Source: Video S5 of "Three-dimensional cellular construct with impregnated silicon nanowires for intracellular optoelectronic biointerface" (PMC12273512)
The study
The authors embed free-standing silicon nanowires in porous 3D scaffolds, grow cells in them, and use a focused laser on single nanowires to stimulate chosen cells while imaging calcium.

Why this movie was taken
It corresponds to Figure 6D, a co-culture of primary neonatal rat cardiomyocytes and myofibroblasts in a 3D scaffold. Left panel: calcium indicator Fluo-4 (green, brighter when calcium rises), spinning disc confocal, so cells above and below the focal plane are not imaged. Right panel: the derived dF/F (relative fluorescence change) of the same field in false colour; no colour key is printed, warm colours presumably mean an increase. The stimulus is one 640 nm pulse (10 ms, 10 mW) on a nanowire; the targeted cell is taken to be a myofibroblast. Neither cell type nor stimulation site is marked in the frames seen. No clock or scale bar is visible; frame interval is not stated.

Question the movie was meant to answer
Does calcium activity in the targeted cell or in other cells change after the laser pulse, and if so where, when and for how long?

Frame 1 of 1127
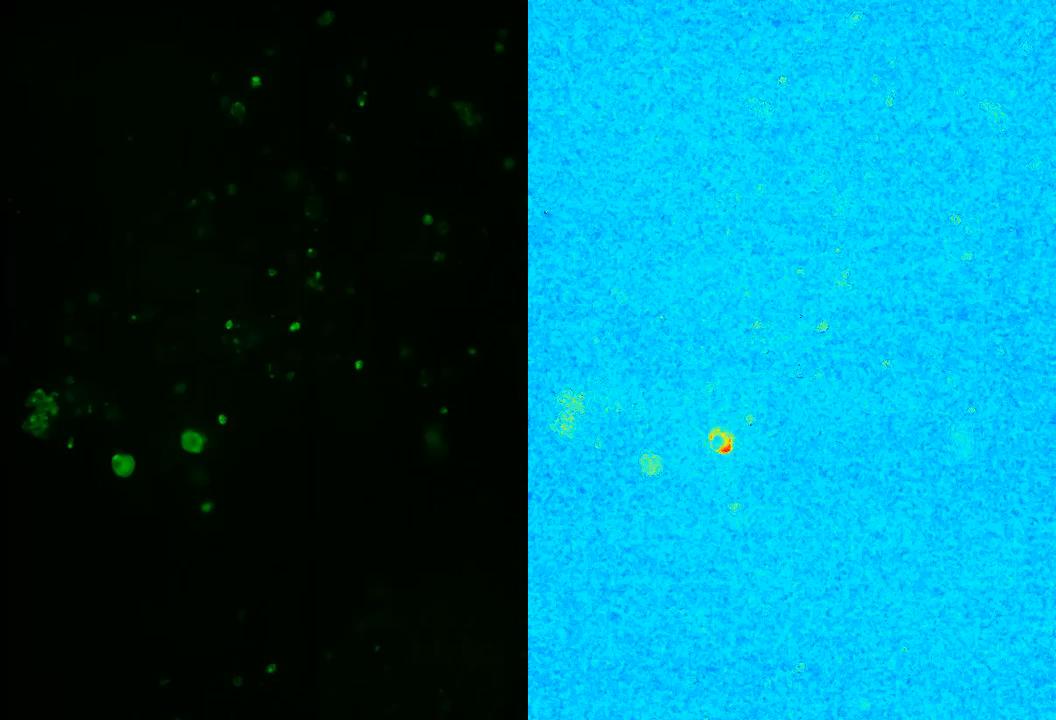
Heart muscle cells and myofibroblasts share a porous scaffold here, and their calcium handling is what the experiment tests. In cardiomyocytes, each action potential opens L-type channels, and the entering calcium releases more from the sarcoplasmic reticulum before pumps clear it. Myofibroblasts do not normally fire action potentials; their calcium rises more slowly, through store release and membrane influx, and in other cultures they can couple to cardiomyocytes through gap junctions. The laser pulse should heat or photoelectrochemically polarise one nanowire, perhaps triggering calcium entry or release that could spread to neighbours.

At this moment most cells in the focal plane appear quiet. Fluo-4 marks scattered rounded cells, small bright bodies (probably cell parts or debris) and a clumped cluster, almost all with dF/F close to background. One round cell is the exception: its dF/F is raised in a ring around a low centre, strongest along one edge, so calcium is probably high in its peripheral cytoplasm, although slight movement of the cell's edge could mimic this. Its similarly sized bright neighbour shows only a weak change, so brightness alone does not mean activity. Whether the active cell is firing spontaneously, is the target, or reflects the choice of baseline cannot be told from one frame.

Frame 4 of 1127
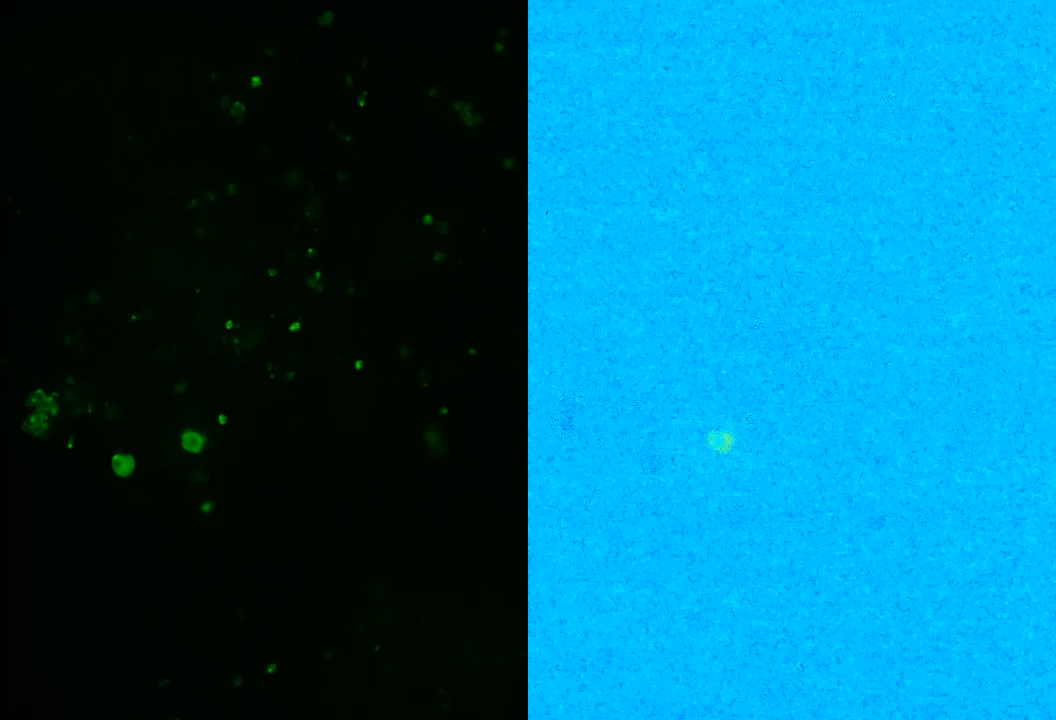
The round cell is near the top of a calcium transient whose release came before or at the start of recording, and only its outer edge has begun to clear. The dF/F ring fades to a faint patch within these frames, but Fluo-4 itself dims by only about 5% across the cell, and the neighbour, cluster and small bodies dim by about 2–5% too. Beyond that shared dimming, the loss sits mainly in the peripheral cytoplasm on the side away from the bright neighbour, while the centre hardly changes. Pumps would act first where calcium was highest and closest to the membrane and store: in a cardiomyocyte, SERCA and the sodium–calcium exchanger; in a myofibroblast, similar pumps, usually more slowly. The unknown frame interval prevents using speed to identify the cell.

The ring fades in place, with no matching loss at the opposite edge, making the movement explanation less likely. The dimming shared with other objects and cell-free background is probably illumination settling or bleaching, not calcium. No other cell rises as this one starts to fall, so there is no sign of spread, and nothing yet links the transient to the laser.

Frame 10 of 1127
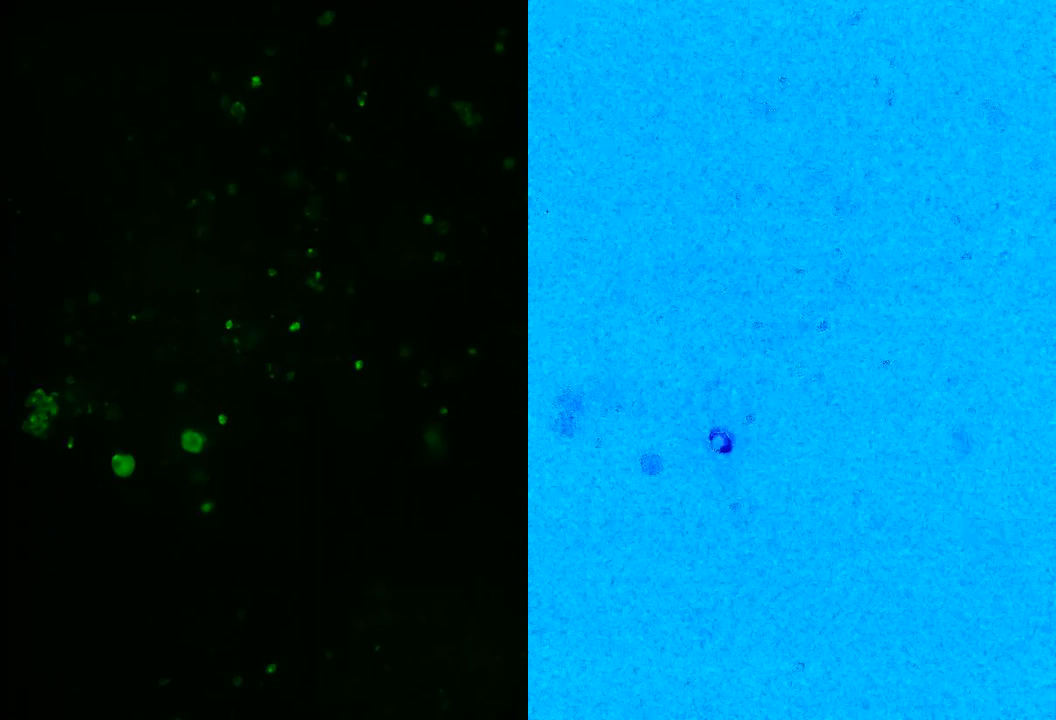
The round cell is in the early part of clearing its transient, with its outer cytoplasm well ahead of its centre. Fluo-4 in the edge away from the bright neighbour has fallen by about a quarter since frame 1, whereas the interior on the neighbour's side is almost unchanged once the dimming shared by all objects is allowed for. The dF/F deficit therefore fills the same peripheral ring that was raised before, deepest at that edge. Calcium seems to be pumped out of, or back into stores from, the outer cytoplasm first, around a nucleus or other slowly exchanging compartment. The apparent hold between frames 7 and 9 is not a resting phase, because those two pictures are nearly identical.

A dF/F below background does not mean calcium below rest. The baseline best matches an average of about the first eleven frames, when this cell was still active, so ordinary clearance already reads as negative. The cluster, the bright neighbour and many small bodies dip weakly together, which suggests illumination or bleaching rather than signalling. No cell shows a new rise, and no laser response is evident.

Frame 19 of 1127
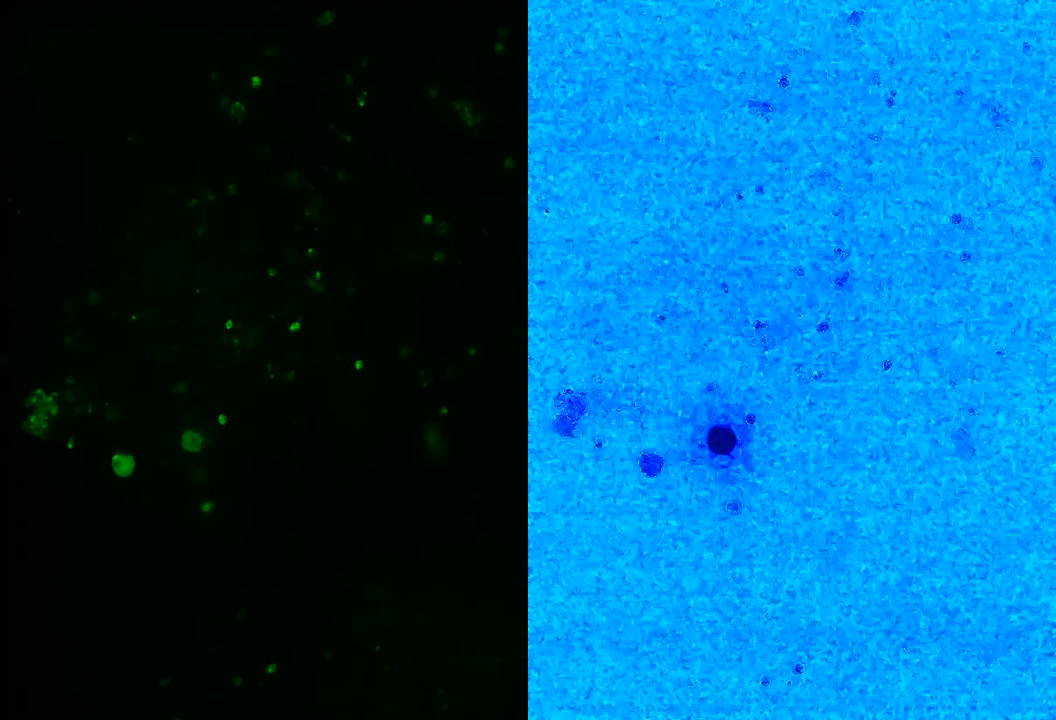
The round cell is clearing most of its calcium now. Its Fluo-4 falls steadily to about two-thirds of the starting level, and the peripheral cytoplasm goes first. The centre then follows, darkening from frame 11 and joining the ring by about frame 15, so the cell is now plainly dimmer and more even. If the centre is the nucleus, this lag fits calcium draining out through nuclear pores as cytoplasmic pumps work; in rat ventricular myocytes, nuclear transients likewise follow the cytoplasm mainly by diffusion and decay more slowly [PMC6373492]. Dye leaking from a damaged cell could look similar. From frame 15 the dF/F sits at the bottom of its display, so only the Fluo-4 signal shows that the fall continues.

The faint halo around the cell is probably its own blurred light dimming, not neighbours responding. The cluster, bright neighbour and small bodies drift down gradually together, which favours photobleaching or settling illumination. No cell shows a calcium rise or spread, and no laser response is evident.

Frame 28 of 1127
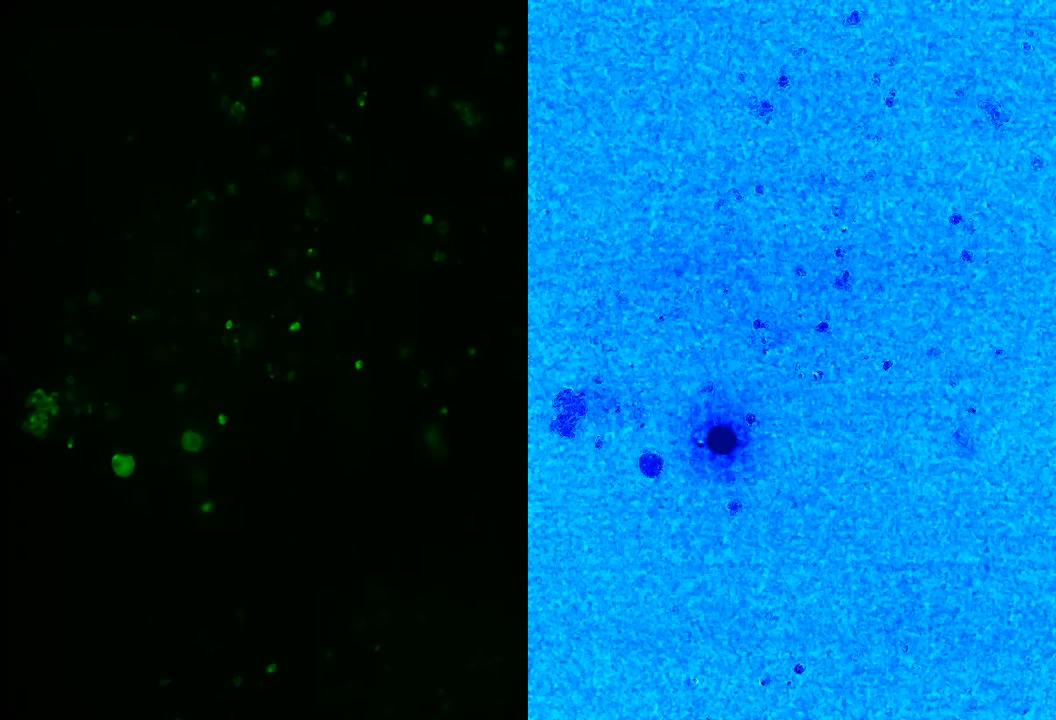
The round cell is still lowering its calcium, but more slowly as it nears its lowest level. Its dF/F is pinned at the bottom of the display, yet Fluo-4 itself keeps dimming, by roughly another eighth since frame 19, and the halo around the cell deepens with it. That link supports reading the halo as the cell's own blurred light. The fall slows smoothly, as expected when pumps work against a shrinking calcium load, though gradual dye loss could still contribute. The cell keeps a compact outline with visible Fluo-4, which argues against sudden rupture but not slow leakage.

A tiny spot beside the cell stands out against the halo from about frame 13 and persists. It could be a small process or bleb holding calcium, but a slightly displaced particle is as likely.

The bright neighbour dims slightly and more evenly, and the cluster drifts down too, as continued bleaching would predict. No other whole cell shows a calcium rise, and no laser response is evident.

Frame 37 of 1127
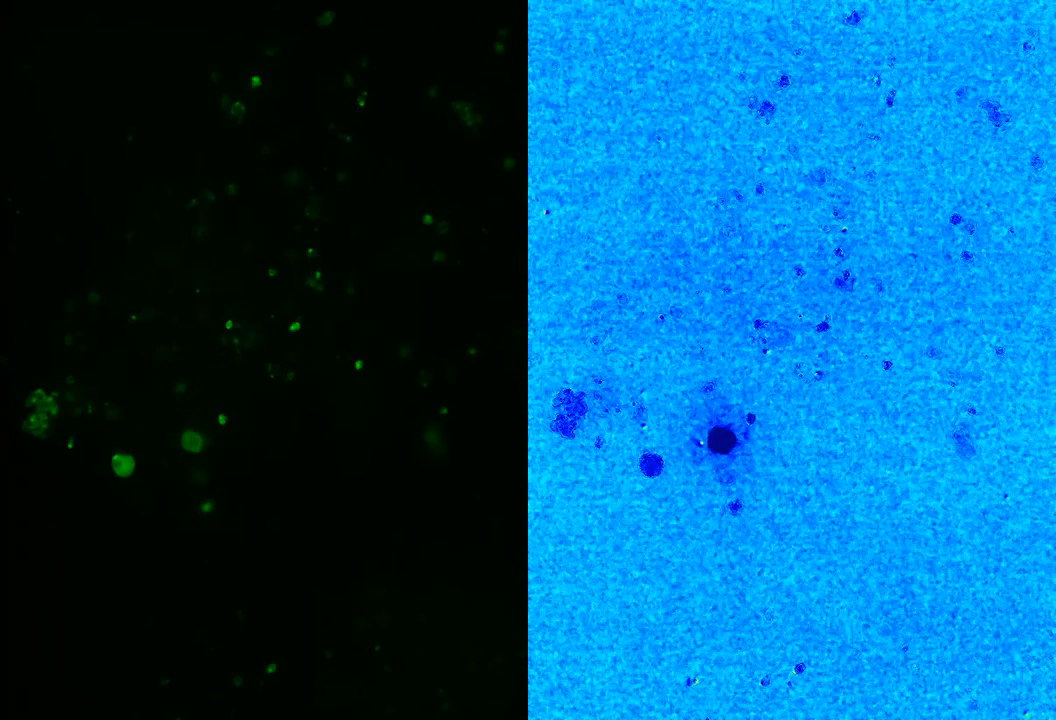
The round cell begins a second calcium release. Its Fluo-4 reaches its lowest level, about half of the starting signal, around frames 31–35, then rises by about 15% by frame 37, and the halo of its blurred light becomes paler and smaller with it. The edge away from the bright neighbour starts first, already lifting slightly at frame 35. The dF/F stays at the display floor only because its baseline was set while the cell was active. Renewed release from the store, with or without membrane entry, would explain this, and a reversal is hard to explain by dye leakage. A focus shift is unlikely because the other objects do not brighten.

The raised spot beside the cell persists, but similar paired light and dark edges now mark several scattered small bodies. This favours slight displacement by scaffold drift over a calcium-holding bleb. The cluster and bright neighbour stay low without any rise, so there is no sign of spread or of an identifiable laser response.

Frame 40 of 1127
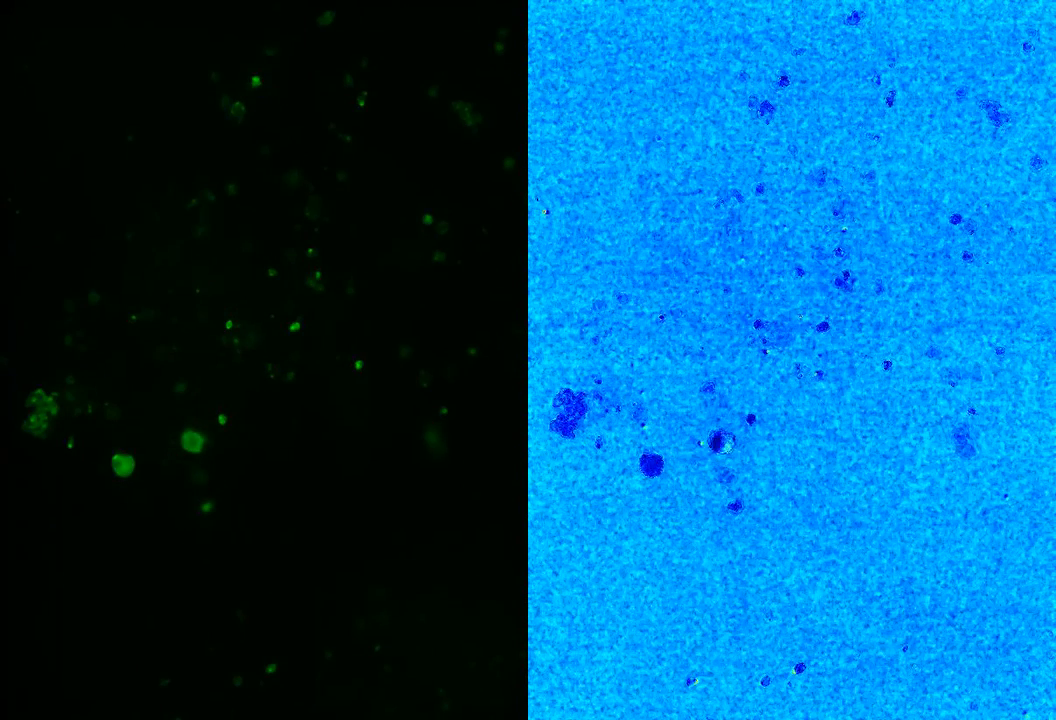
The round cell nearly completes the rise of its second calcium transient. Fluo-4 climbs from its low at frame 35 to almost its peak by frame 40, a gain of more than half in about five frames. By frame 39 the halo has faded further and the edge away from the bright neighbour has lifted off the dF/F floor. One frame later that side is above background and most of the outer cytoplasm has recovered; only the interior toward the neighbour stays low, because it rises slightly later and by less. This local start, followed by spread, looks like a calcium wave, probably store release that triggers further release through ryanodine or IP3 receptors. The lagging interior could be the nucleus.

A rise this fast after a slow decay argues against dye leakage, and the halo vanishing with it supports blurred light from this cell. The bright neighbour and cluster do not rise. Because this cell was already active at the start, the new rise may be spontaneous; a laser trigger cannot be established or excluded.

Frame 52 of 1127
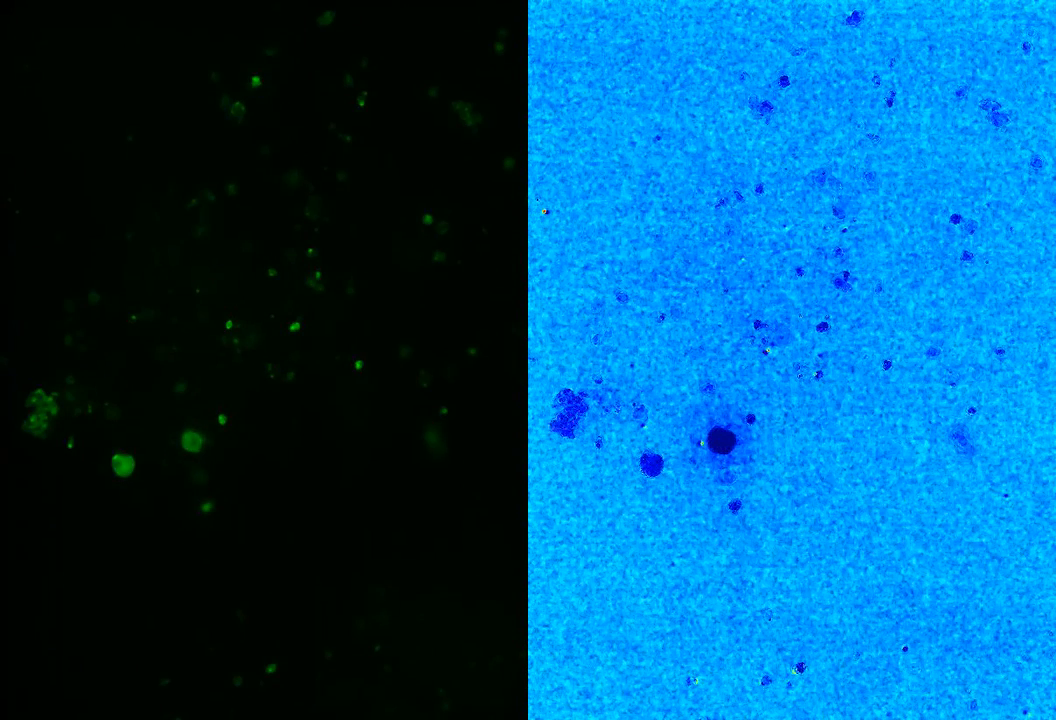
The round cell holds its second calcium transient for about eight frames and then starts to clear it. Fluo-4 stays near its peak from about frame 41 to 48, and by frame 52 it has given back only about a third of its rise. The dF/F picture drops to its floor sooner than this because its baseline is too high for this cell, so the floor at frame 52 does not mean calcium is at rest. The edge away from the bright neighbour falls first, from about frame 47, while the interior on the neighbour's side stays near its peak until about frame 51. A compartment that both fills and drains late fits a nucleus exchanging calcium with the cytoplasm by diffusion, while SERCA and membrane pumps act outside it.

A plateau before the fall suggests that release or entry keeps pace with the pumps for a while. Two transients with full recovery between them suggest a viable cell that releases calcium as its stores refill, though two events cannot establish a rhythm. After the early shared dimming is allowed for, the second is about as strong as the first visible level. The neighbour and cluster stay flat, so no spread is visible, and no laser trigger can be assigned.

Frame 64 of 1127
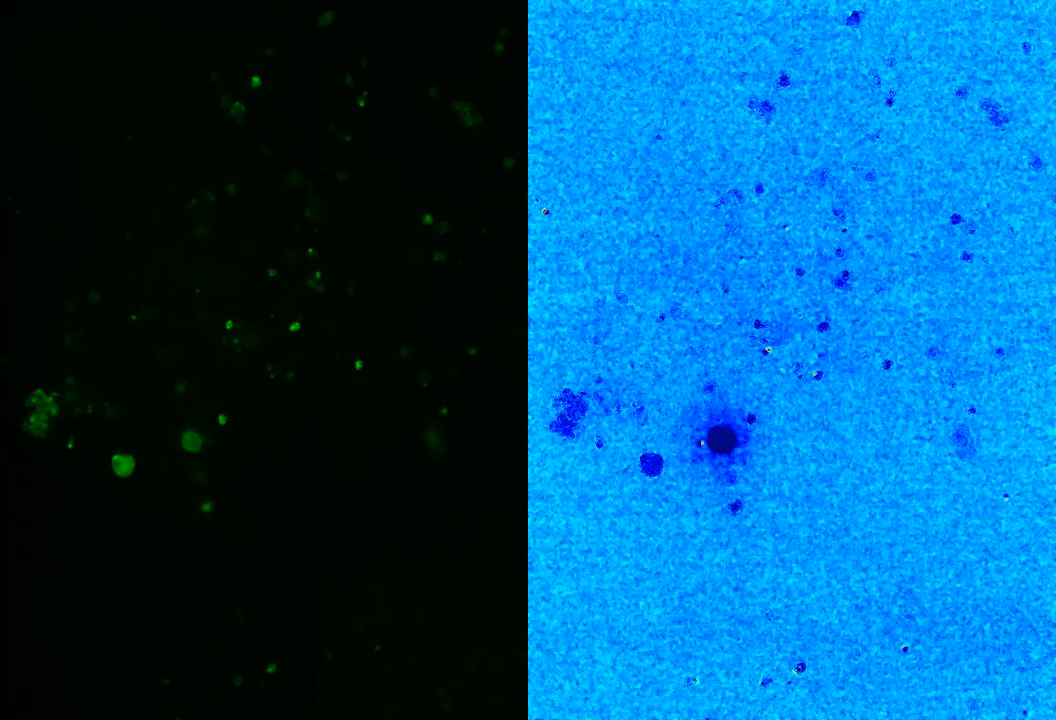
The round cell is in the later part of clearing its second calcium transient, with no third release yet. From frame 52 to frame 64 its Fluo-4 falls from about two-thirds to about a quarter of the transient's height, while the dF/F stays at its floor and the halo deepens. The Fluo-4 decline is one smooth decay that slows as it goes, not a quick fall followed by a separate slow tail; the abrupt drop seen in dF/F comes from its high baseline and clipped display. The first transient ended the same way, which suggests the same clearance machinery working twice. Pumps probably set most of this course, with the late-draining interior, buffers and Fluo-4 itself slowing its end. Meanwhile, SERCA is probably reloading the store and the release channels are recovering, which would set the wait before another release.

The cell keeps its compact, dye-filled outline, so there is no sign of rupture. The bright neighbour and cluster stay low without a rise, and neither spread nor a laser response is evident.

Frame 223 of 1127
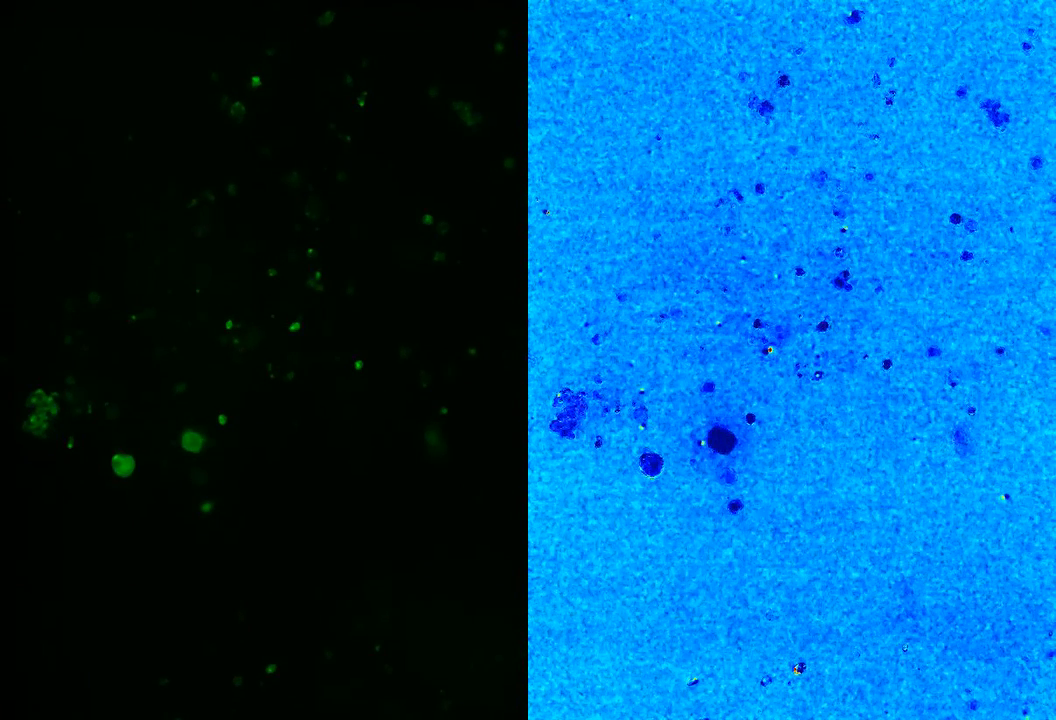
The round cell keeps cycling its calcium, with four more releases since frame 64, centred near frames 75, 120, 168 and 209. The waits are about 37, 45, 48 and 41 frames, so the pace slows and then begins to recover. Before each release Fluo-4 falls back to nearly the same low level, so clearance has time to finish. The fourth release is already under way at frame 209, peaks by about frame 215, and at frame 223 only about a third of the rise has been cleared, although the dF/F is back at its floor.

The edge away from the bright neighbour rises first and falls first, while the opposite interior lags, as at frame 40. A repeated starting site suggests a fixed cluster of especially excitable release channels, firing once SERCA has refilled the store. The evener Fluo-4 in the centre at this stage fits a nucleus that drains late.

Repetition makes a self-driven oscillator more likely than one laser response, though the pulse could still have altered its rate. The neighbour and cluster show no rise timed to these releases; paired light and dark edges on small bodies fit slow drift.

